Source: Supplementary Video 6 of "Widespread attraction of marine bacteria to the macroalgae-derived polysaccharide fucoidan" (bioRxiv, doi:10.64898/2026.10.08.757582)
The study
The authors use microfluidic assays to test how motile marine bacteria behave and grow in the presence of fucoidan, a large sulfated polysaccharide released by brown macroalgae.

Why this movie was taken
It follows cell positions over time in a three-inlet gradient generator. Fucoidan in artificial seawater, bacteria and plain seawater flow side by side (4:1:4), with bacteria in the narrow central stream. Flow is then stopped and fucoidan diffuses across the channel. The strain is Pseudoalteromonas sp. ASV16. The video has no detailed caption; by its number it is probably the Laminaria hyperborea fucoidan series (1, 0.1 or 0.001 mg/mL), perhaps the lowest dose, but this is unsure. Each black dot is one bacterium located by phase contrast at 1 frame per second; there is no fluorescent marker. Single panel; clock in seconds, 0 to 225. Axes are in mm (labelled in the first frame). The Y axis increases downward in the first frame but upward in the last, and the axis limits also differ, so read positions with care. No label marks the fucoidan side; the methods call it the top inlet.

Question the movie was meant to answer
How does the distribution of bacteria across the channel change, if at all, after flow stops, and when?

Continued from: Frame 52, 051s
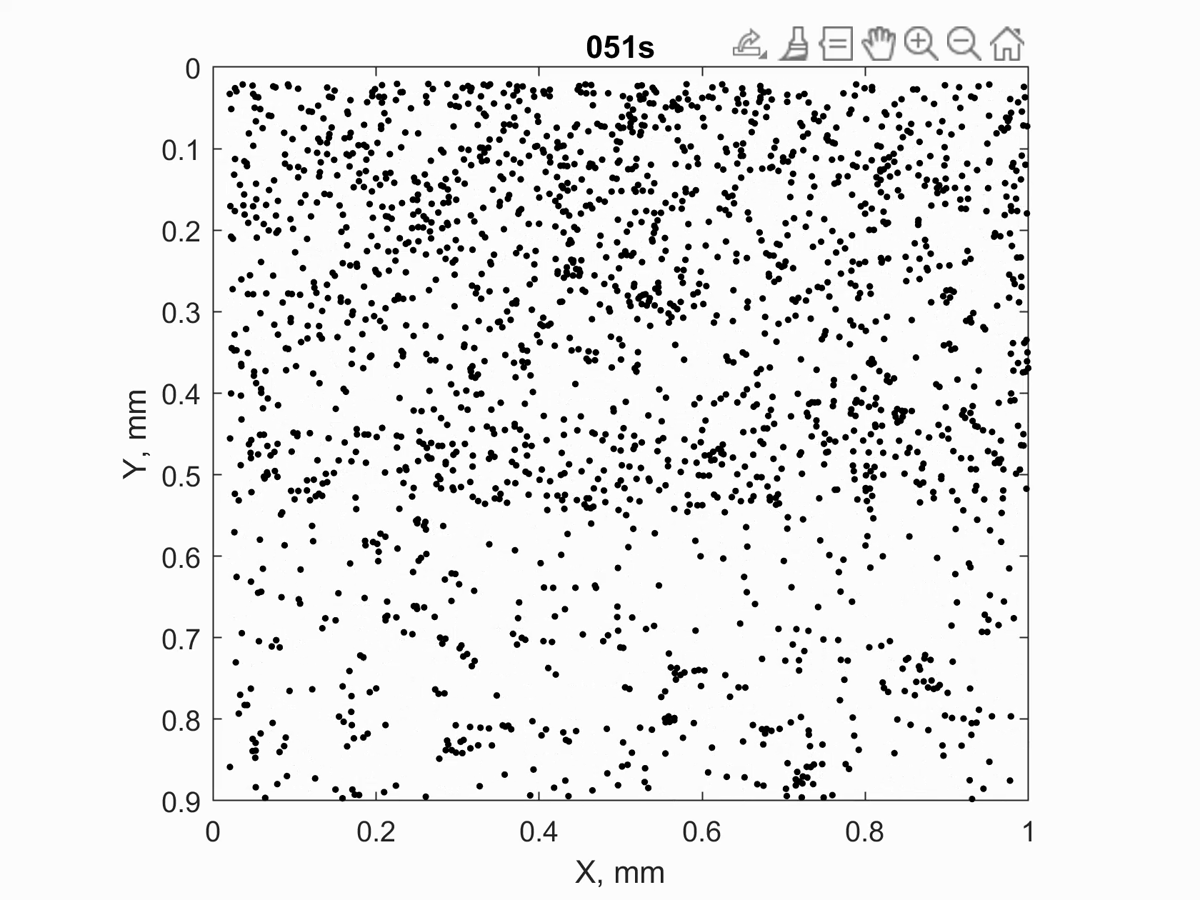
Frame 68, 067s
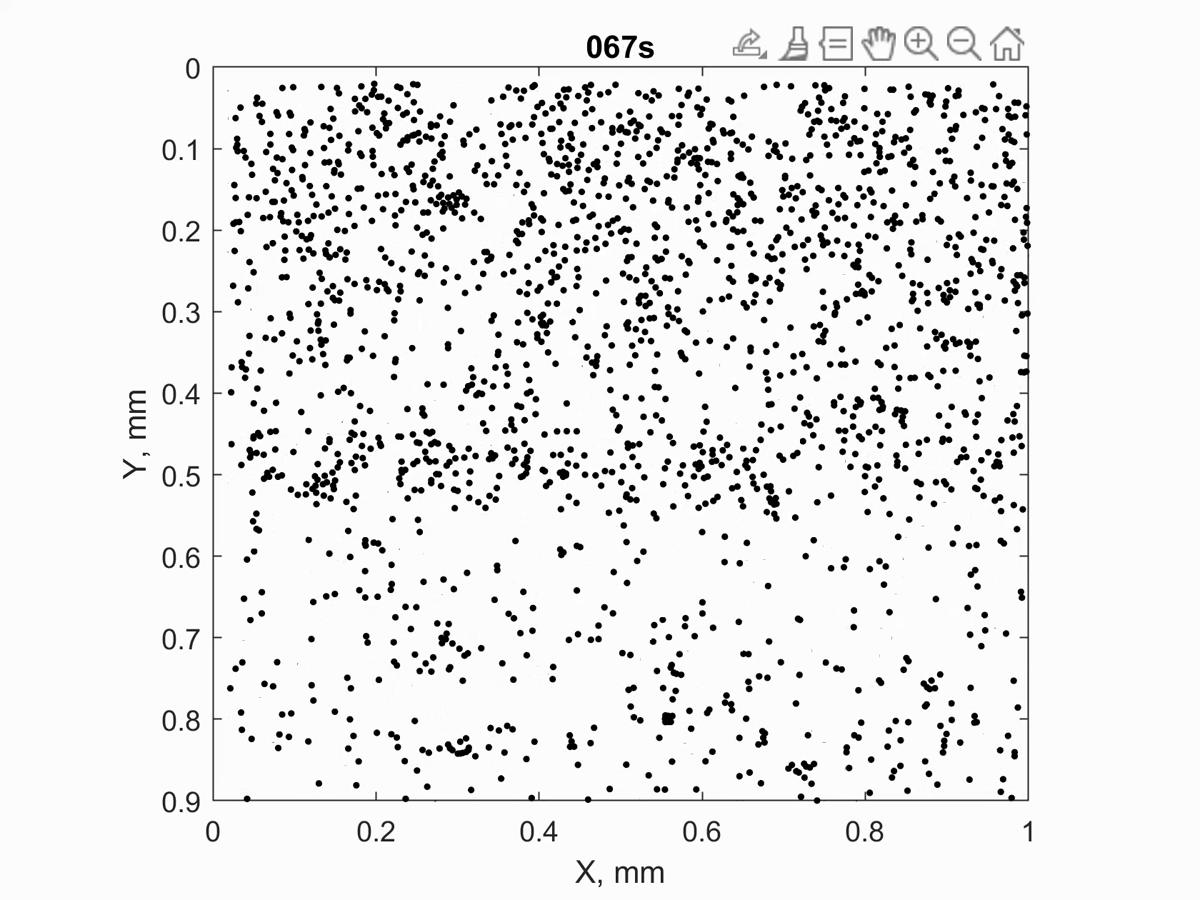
ASV16 swimmers stay gathered on the low-Y side, the presumed fucoidan side, while the high-Y half keeps losing cells slowly, by about 8% over these 16 s. Cells below 0.15 mm remain near twice their number at 0 s. The low-Y flank and gap together now hold about three times as many cells as the region beyond the band, up from about one and a half times at 0 s. The bias is therefore being maintained and the asymmetry is still growing, although the crest itself no longer rises.

The central band looks thinner at 67 s but has lost almost nothing over the interval. About half of its cells still stay within a few micrometres from second to second, so the absence of drainage into low Y says nothing against attraction: these cells do not swim.

More than a minute in, unbiased swimmers would already be evening out the two flanks, while fucoidan has probably spread only tens of micrometres. The crowded spot near 0.16 mm is especially dense at 67 s and remains in place, as an attached aggregate or particle would.

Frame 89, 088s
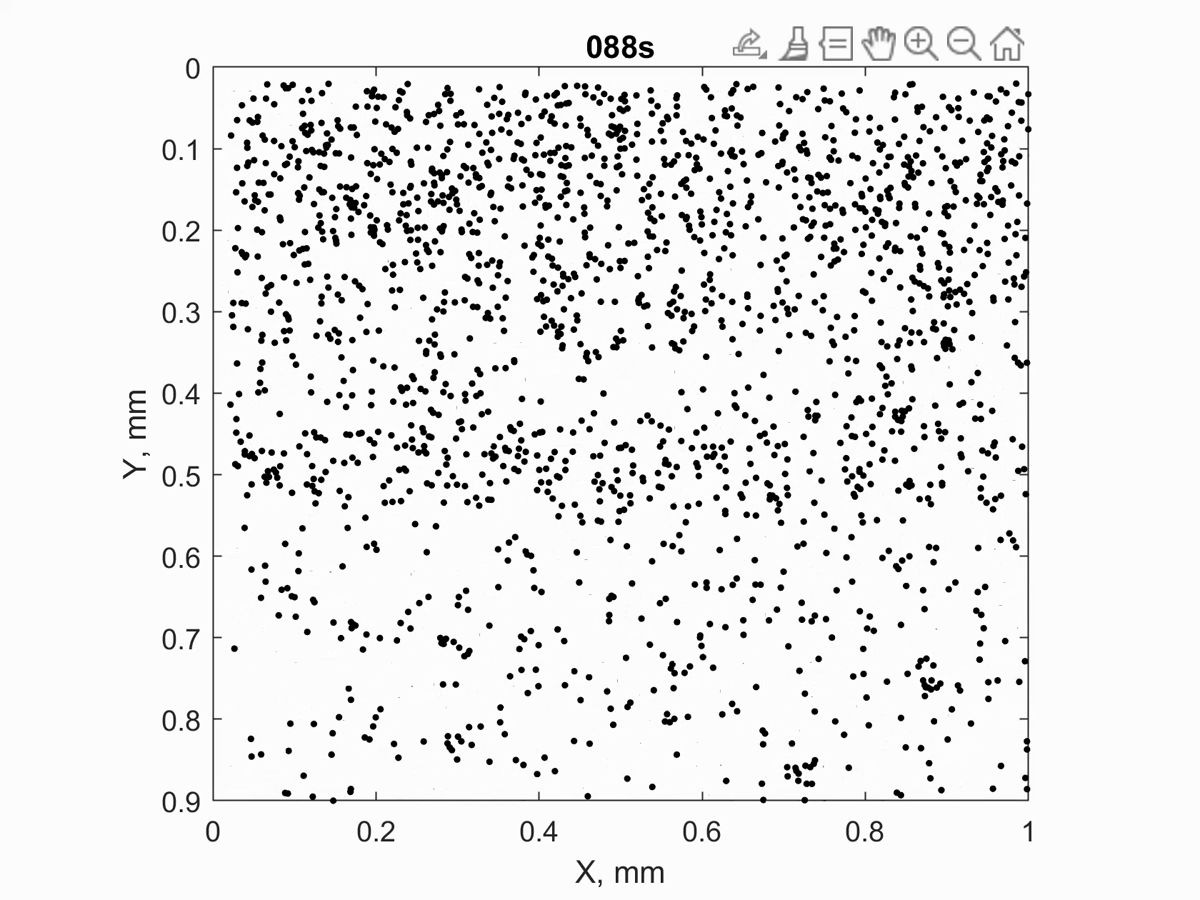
ASV16 swimmers remain gathered on the low-Y side through these 21 s. The high-Y half falls by a further 8%, to about half of its number at 0 s, and the sparse zone at 0.33 to 0.42 mm reaches its emptiest state so far at 88 s. The low-Y flank holds steady in total. Apparent shifts of its densest part, near 0.05 to 0.25 mm at 78 to 81 s and 0.1 to 0.2 mm at 88 s, are small and within counting fluctuation.

The band still ends near 0.55 mm and has slimmed by about 10%. More than half of its cells lie at nearly the same place one second later, and the common drift along the channel is below 1 µm/s. The band is therefore not a stream being renewed by flow. Its cells wander slowly over ten seconds, as expected of non-swimming cells moved by Brownian motion.

This leaves two groups: non-motile cells that stay where the inlet stream placed them, and swimmers that avoid neither flank by chance but are held, by a bias, on the low-Y side.

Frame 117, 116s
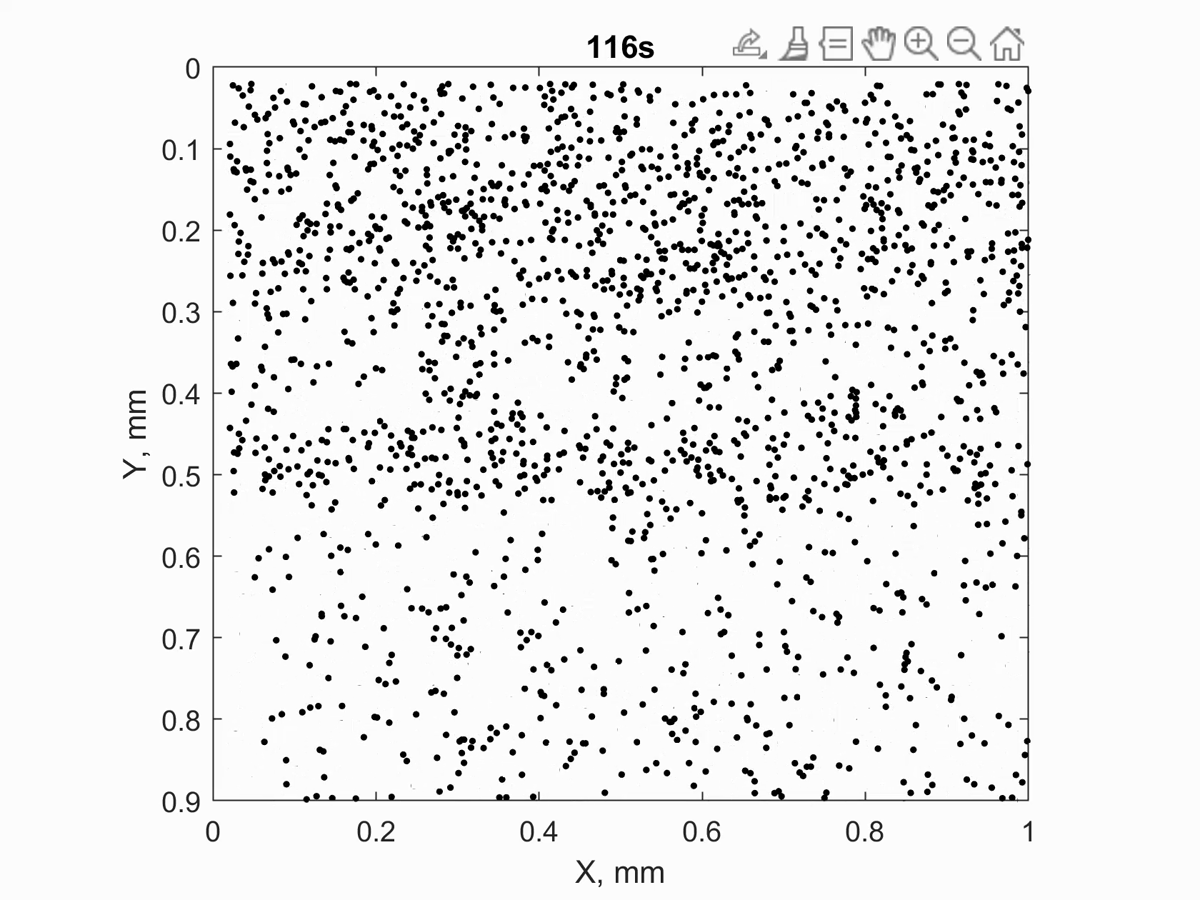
ASV16 cells begin to relax from their crowding on the presumed fucoidan side. Cells below 0.15 mm hold steady until about 100 s and then decline, ending about 8% lower, while those at 0.15 to 0.33 mm do not. The population thus spreads more evenly out to about 0.3 mm. The sparse zone beside the band stops emptying and starts to refill slightly, and the high-Y half stays near half its initial number.

The central band remains at about 0.43 to 0.53 mm; its poorer definition at 111 s is brief. Its cells still stay nearly in place, with little drift along the channel, so non-motile cells and not residual flow keep it there.

A weakening pull would let swimmers spread back in this way. The cue may be flattening as it diffuses, the cells may be adapting, or some may be leaving the focal plane. A gradient of a polymer as large as fucoidan should fade more slowly than this, so a faster-diffusing solute is possible.

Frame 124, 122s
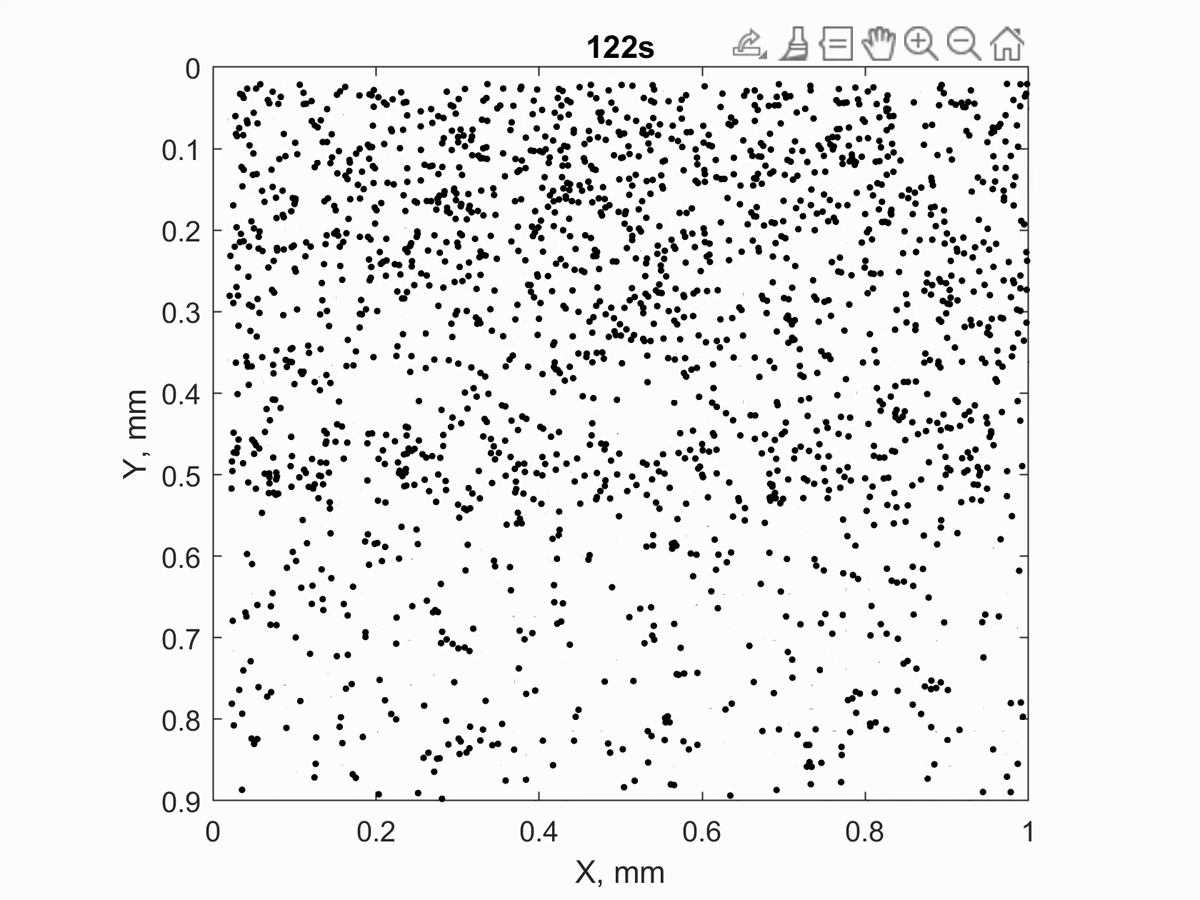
ASV16 cells keep the same broad pattern over these 6 s. The low-Y population, on the presumed fucoidan side, is spread out to about 0.35 mm, so the sparse zone narrows to roughly 0.37 to 0.43 mm. Over this short time the change is within fluctuation, but it continues the slow spreading since about 100 s, in which swimmers return toward the stream from the far low-Y flank. The central band still ends near 0.54 mm.

If flow stopped near 0 s, fucoidan has by now probably diffused about 50 to 100 µm, enough to reach much of the band. The band's persistence does not show that the cells fail to sense it, because about half of these cells scarcely move at all. The swimmers are the ones that report sensing, and they remain strongly one-sided.

Several high-Y clusters, such as those near 0.80 and 0.86 mm, recur in place. If they are attached cells or fixed detections, freely swimming cells are even scarcer there than the counts suggest.

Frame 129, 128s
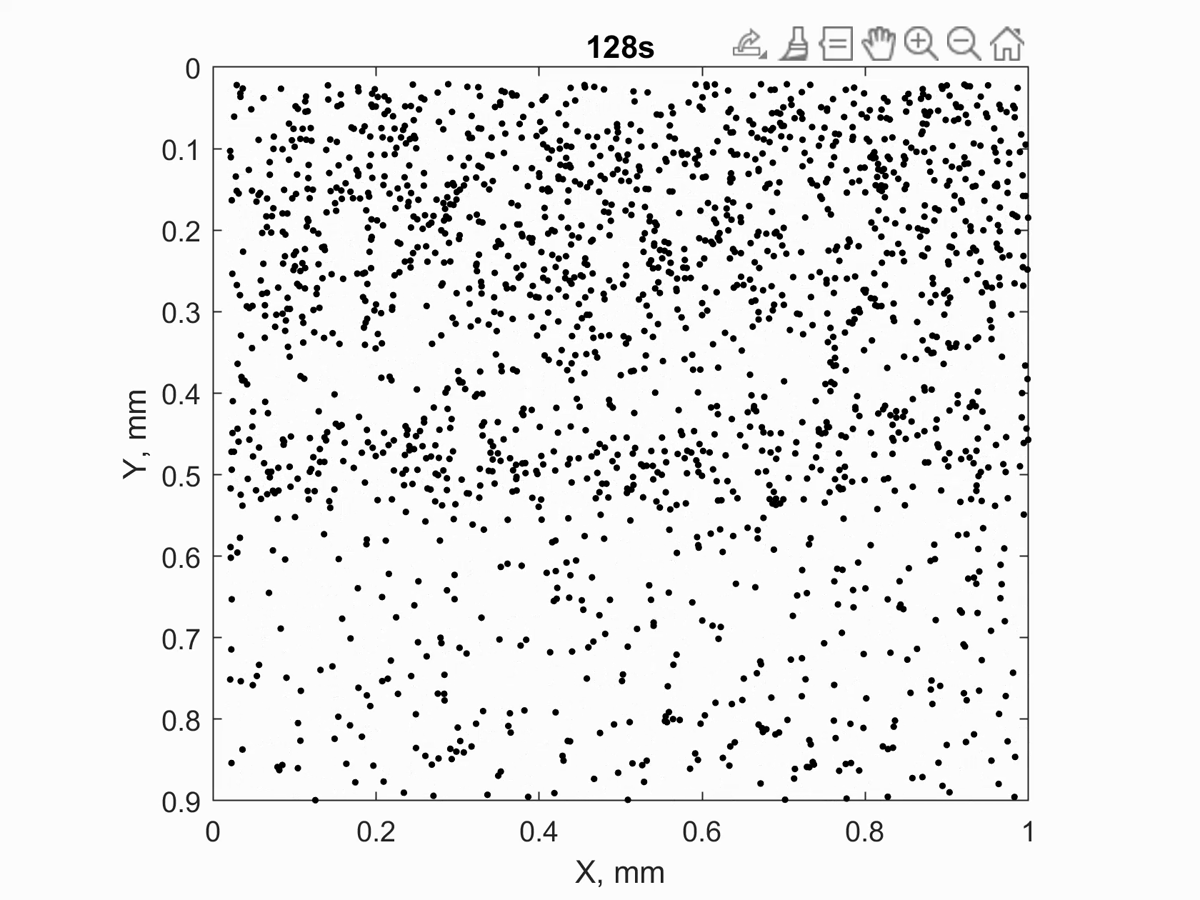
ASV16 cells show no measurable redistribution over these 6 s. The low-Y population, on the presumed fucoidan side, stays broad out to about 0.33 mm, the sparse zone lies at about 0.34 to 0.42 mm, and the high-Y half stays sparse. The number of cells in the sparse zone varies from second to second only as much as random counting would allow, so its apparent filling and clearing need no collective movement.

The band still ends near 0.54 mm. About half of its cells return within a few micrometres one second later, and only a slow wander separates their positions over ten seconds. They are probably not glued down, since they drifted with the fading flow at the start. Suspended cells that do not swim would behave this way. Matches after 6 s, such as the small clusters near 0.43, 0.49 and 0.53 mm, therefore underestimate how much of the band is passive.

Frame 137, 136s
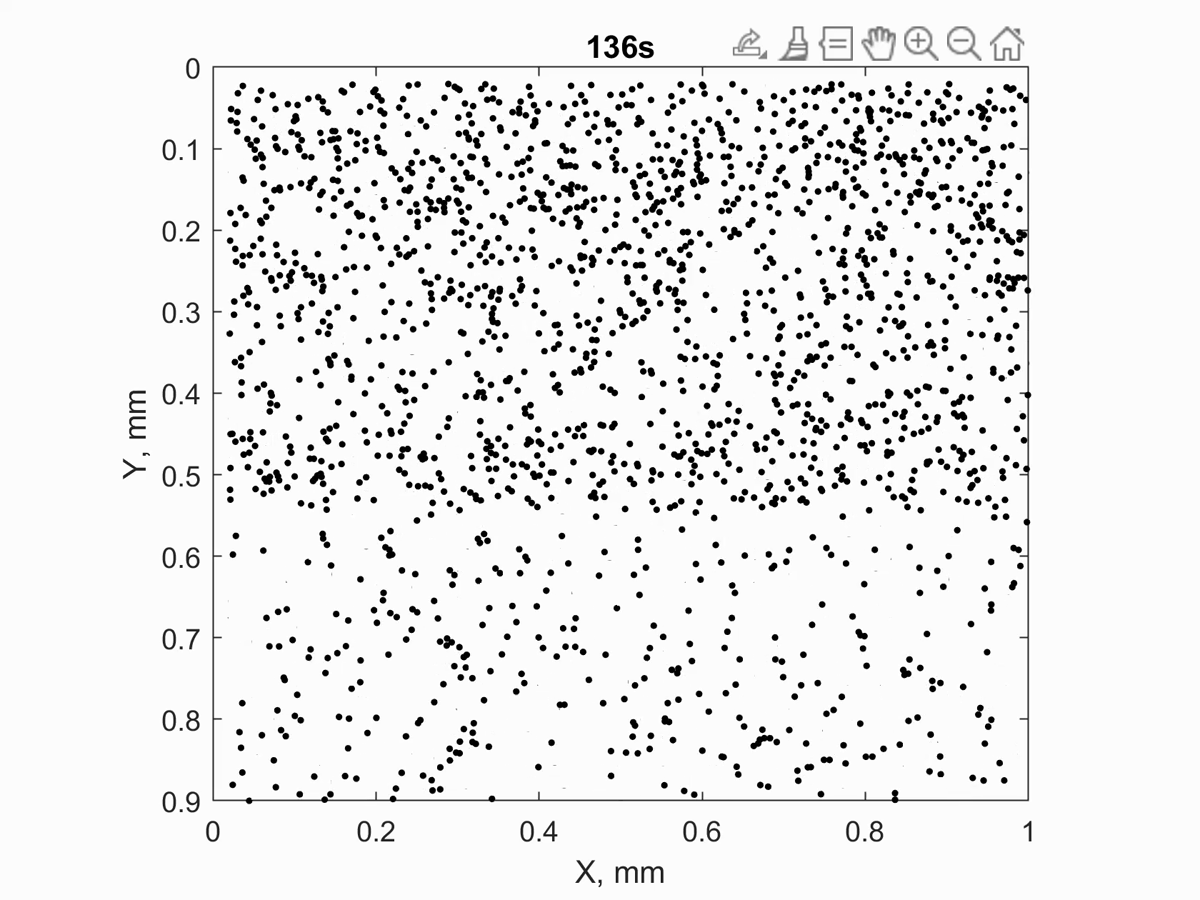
ASV16 swimmers remain mostly on the presumed fucoidan side, with no clear net shift over these 8 s. The sparse zone at about 0.35 to 0.42 mm holds a few more cells on average than in the previous seconds, and so does the zone just beyond the band, but each gain is close to counting fluctuation. At 136 s the sparse zone is fuller along the whole channel, with the most cells far along it. These changes fit individual swimmers crossing in both directions better than a chemotactic front, which should advance steadily.

The band remains at about 0.43 to 0.54 mm and the high-Y half stays sparse. The band's fixed width comes from its non-swimming cells, so it does not argue against mixing by the swimmers around it. Their continued one-sidedness still suggests a standing bias.

Dense groups near 0.12 mm at 133 and 135 s disperse or move within about a second, as expected for chance gatherings of swimmers rather than growing accumulation.

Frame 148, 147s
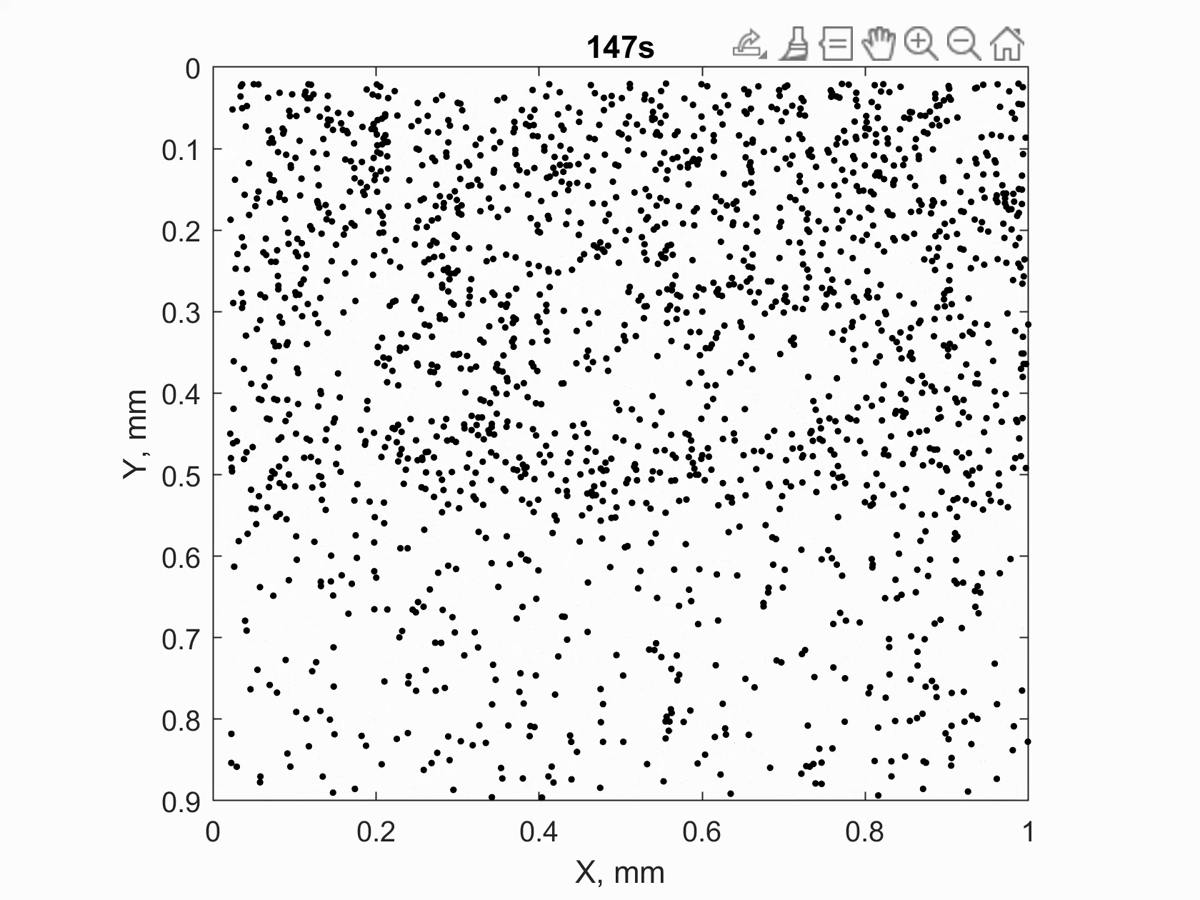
ASV16 cells keep relaxing slowly on the presumed fucoidan side. Cells below 0.15 mm decline by about 5% over these 11 s, and the sparse zone beside the band holds slightly more cells than it did at 88 s. The central band remains at about 0.43 to 0.54 mm, and the high-Y half stays sparse, near half its initial number.

Cells in the sparse zone are unevenly placed. At 147 s they are thinner at X of about 0.4 to 0.75 mm and thicker on both sides. Fucoidan should vary across the channel but hardly along it, so a chemotactic response should clear the whole length alike. With only about 120 cells in the zone, chance placement of individual swimmers can account for much of this patchiness, and flow along the channel is now too slow to carry groups through it in seconds.

A dense group near 0.1 mm at 147 s is probably a chance gathering. The cluster near 0.80 mm recurs at its spot and is probably attached cells or a fixed detection.

